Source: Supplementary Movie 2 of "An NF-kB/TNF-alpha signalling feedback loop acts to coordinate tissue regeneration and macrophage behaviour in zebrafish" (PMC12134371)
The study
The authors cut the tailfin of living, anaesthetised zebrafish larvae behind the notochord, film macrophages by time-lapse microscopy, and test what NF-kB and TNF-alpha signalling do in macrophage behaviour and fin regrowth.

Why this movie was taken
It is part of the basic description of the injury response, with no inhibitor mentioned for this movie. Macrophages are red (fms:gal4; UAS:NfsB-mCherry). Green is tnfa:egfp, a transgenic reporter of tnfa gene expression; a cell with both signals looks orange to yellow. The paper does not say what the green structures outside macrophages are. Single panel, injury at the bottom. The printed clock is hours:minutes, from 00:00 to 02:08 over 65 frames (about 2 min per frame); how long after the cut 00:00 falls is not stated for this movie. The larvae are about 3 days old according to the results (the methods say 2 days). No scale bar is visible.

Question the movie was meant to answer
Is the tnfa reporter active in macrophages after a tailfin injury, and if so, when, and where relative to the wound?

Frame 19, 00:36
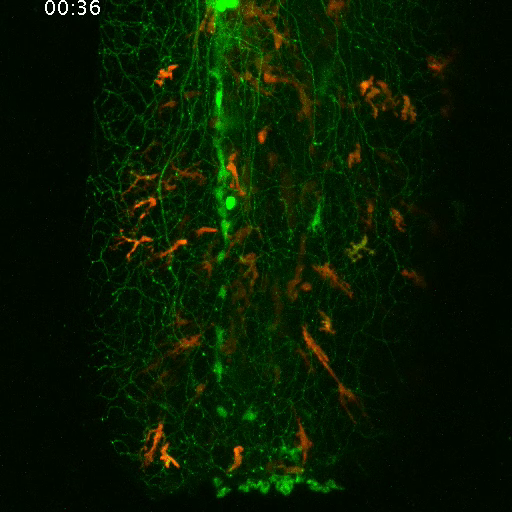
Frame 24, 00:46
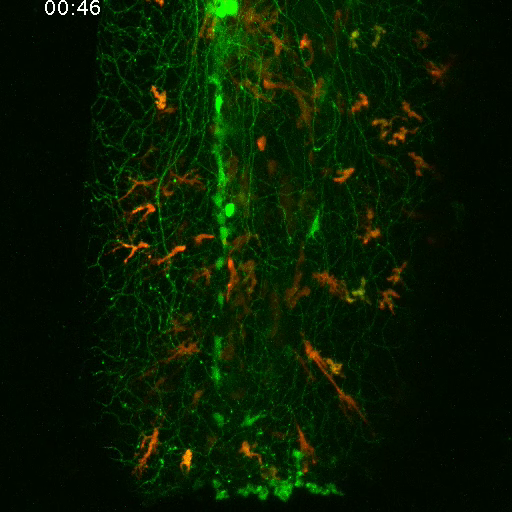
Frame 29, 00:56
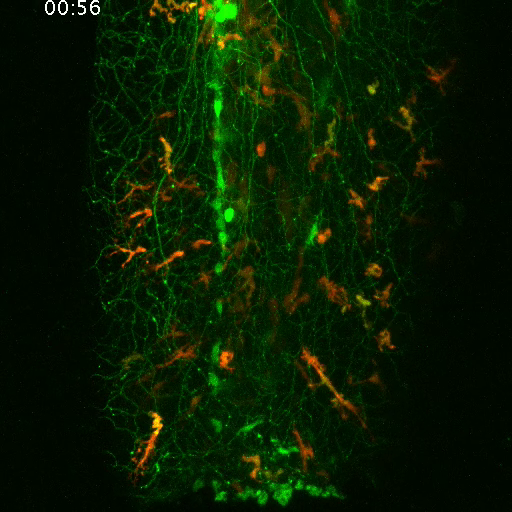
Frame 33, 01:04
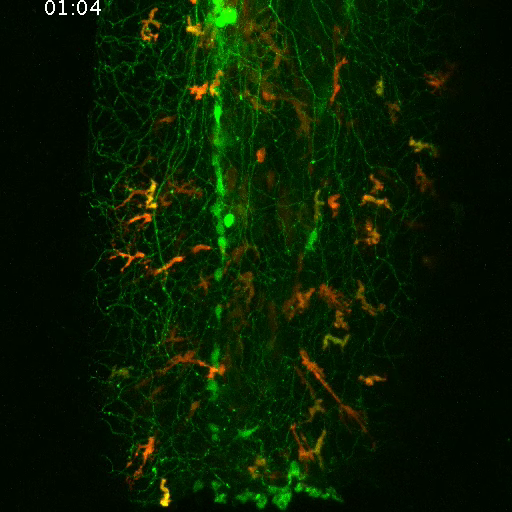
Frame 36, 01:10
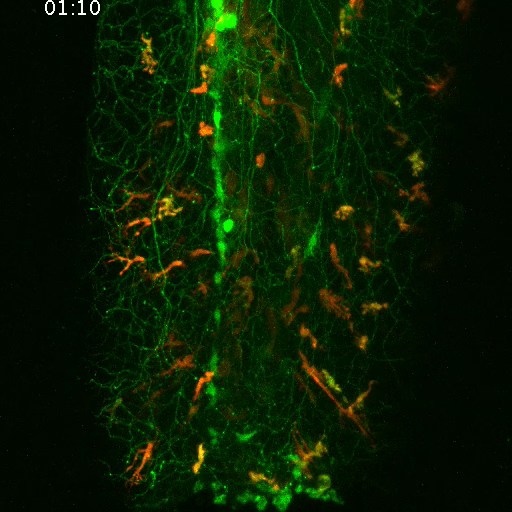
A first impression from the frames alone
Two macrophages seen at the same time switch on about an hour apart. At 00:32 one reporter-poor macrophage is in the fin fold and another runs beside the midline. The first is visibly gaining reporter by 00:56 in the anterior fin. The second curls near the midline around 01:02, runs on, and is probably the mCherry-dominant cell that joins the wound group at 01:30. It stays near 0.3 until 01:34 and then climbs to about 0.6 by 01:52. Time in the fin alone therefore does not set activation. Route, prior history or intrinsic responsiveness may matter.

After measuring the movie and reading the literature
Two fellow macrophages light up at different times
In one injured zebrafish larva, two immune cells that came into view within about two minutes of each other raised their inflammation reporter roughly 35 to 55 minutes apart, and the later one was the one that reached the wound.

First, what could not be tested: there is no second untreated tnfa movie, cell origin is not visible, and nothing is known of the cells before they enter the field. The result is one matched pair in one larva.

Macrophages answering a tailfin cut switch on the tnfa reporter, but not in unison. Two cells come into view at 00:28-00:30, both with a low green-to-red ratio. A wanders down the left fin fold. B runs beside the midline. B can be followed without a gap through a 20-minute dwell, into the wound group and out again, so the first reader's uncertain link is very probably right. Its one contact with a yellow neighbour, at 01:28-01:32, leaves the ratio about unchanged, and the later climb is in an isolated cell.

A begins to brighten at about 40 minutes and passes 0.45 at 54. B stays low to 01:34, apart from readings over green midline tissue, then climbs to 0.60 by 01:52; its hinge is at 74 minutes and its crossing at 102. Changing the mask, threshold and measure keeps B later in 39 of 40 settings; the exception is a loose mask over bright midline tissue. The gap is 34 minutes by hinge and 46-54 by net-ratio threshold, so 'about an hour' is high. Net green rises while red does not fall overall, so bleaching and background are unlikely.

The interpretation splits. For this pair, time in view alone does not predict onset, and nor does reaching the wound: A brightened far from the cut, while B reached the wound group near baseline. But B is the late one of four. A, C and D crossed the same level at 54, 52 and 40 minutes in different places, which would also fit a common timer with one outlier. Time in view is also a weak stand-in for exposure, because some cells enter already green. Route was offered as a cause. Midline cells are on average less green, but a yellow and an orange cell share the upper midline at the same time, which speaks against route alone. Origin, history and intrinsic responsiveness remain untested. Because EGFP lags transcription (general knowledge), B's trigger may predate its arrival.

The source paper counts tnfa-positive cells hourly (Fig. 1J, Fig. 3M-N, Supplementary Tables 3 and 5) and says its movies could not separate cells by origin. Nguyen-Chi 2015 already reported that only some recruited macrophages start expressing tnfa and that later ones arrive activated. Staggered onset is thus a known kind of behaviour; the addition is one pair with a measured delay. The decisive test is onset curves for all entering cells in several larvae, with origin marked by photoconversion.

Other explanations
1. Origin or prior history, for example caudal haematopoietic versus peripheral (about 30%, can be the cause of the main explanation). For: F and others are already green on entry; E and Y differ in the same place. Against: origin is not visible; the paper says it could not distinguish it.

2. Route or depth, midline low and fold high (about 15%, lowered). For: moving midline detections have median 0.18-0.29 in each time bin, against 0.23-0.42 left and 0.25-0.48 right; B and E are low. Against: Y is yellow on the midline; A stays high when it visits the midline; late fold entrants can be low; recent entry and bright midline background confound the medians.

3. Contact with the wound or active cells triggers B (about 15%). For: the steep rise follows its stay at 01:24-01:34. Against: short lag, a small rise at about 01:16, and A rises without wound contact.

4. Common timer since injury with B as a chance outlier or slow accumulator (about 20%). For: A, C, D cross within 14 min. Against: it does not explain B, E, or cells green from 00:00.

5. Track swap (<5%). Against: 2-min continuity, similar ratio across contact, climb in an isolated cell.

6. Bleaching, background, saturation (<5%). Against: stable red, falling local background (about 39 to 30), absolute green up, 39 of 40 analysis settings agree.

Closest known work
Nearest: PMC4521581 (opened by keyword passages), Nguyen-Chi 2015 eLife. Same: 4D imaging of tnfa:eGFP-F macrophages at a 3 dpf fin cut; recruited from 1 hpA, only some start to express from 3 hpA, and from 5 hpA already activated cells arrive. Left as new: one pair with matched entry, a measured 34-54 min gap, and a late cell that reached the wound still near baseline.
PMC5596562 (opened by passages): tnfa+ and tnfa- subsets with different kinetics; population counts, not onset curves.
PMC6413720 (opened by passages): peripheral and CHT macrophages differ in behaviour after tail amputation; tnfa by tail qPCR only.
PMC12134371 (source, opened): hourly counts; origin question left open.
PMC8871371 (abstract only): TNFa+ and TNFa- wound macrophages differ metabolically.
PMC12861901 (abstract opening only): macrophage transcriptomes over wound healing.

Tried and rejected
Route as the cause: the midline medians favoured it, but yellow cell Y on the same upper midline as orange cell E counts against it, so it was lowered. Hinge fits for C (6-36 min) and D (at the range limit) are unreliable; threshold crossings are quoted instead. Raw ratio with a loose mask and the lowest threshold puts B before A (44 versus 50 min), from midline background; the other 39 of 40 settings put B later. Automated linking made swaps (track 24 joins D to B; track 6 joins a static cell to A) and was used as a survey only. Whole-frame phase correlation gave implausible drift. Y's net ratio is unstable, so only its raw ratio and colour are used. S3 and S4 were rejected as replicates.

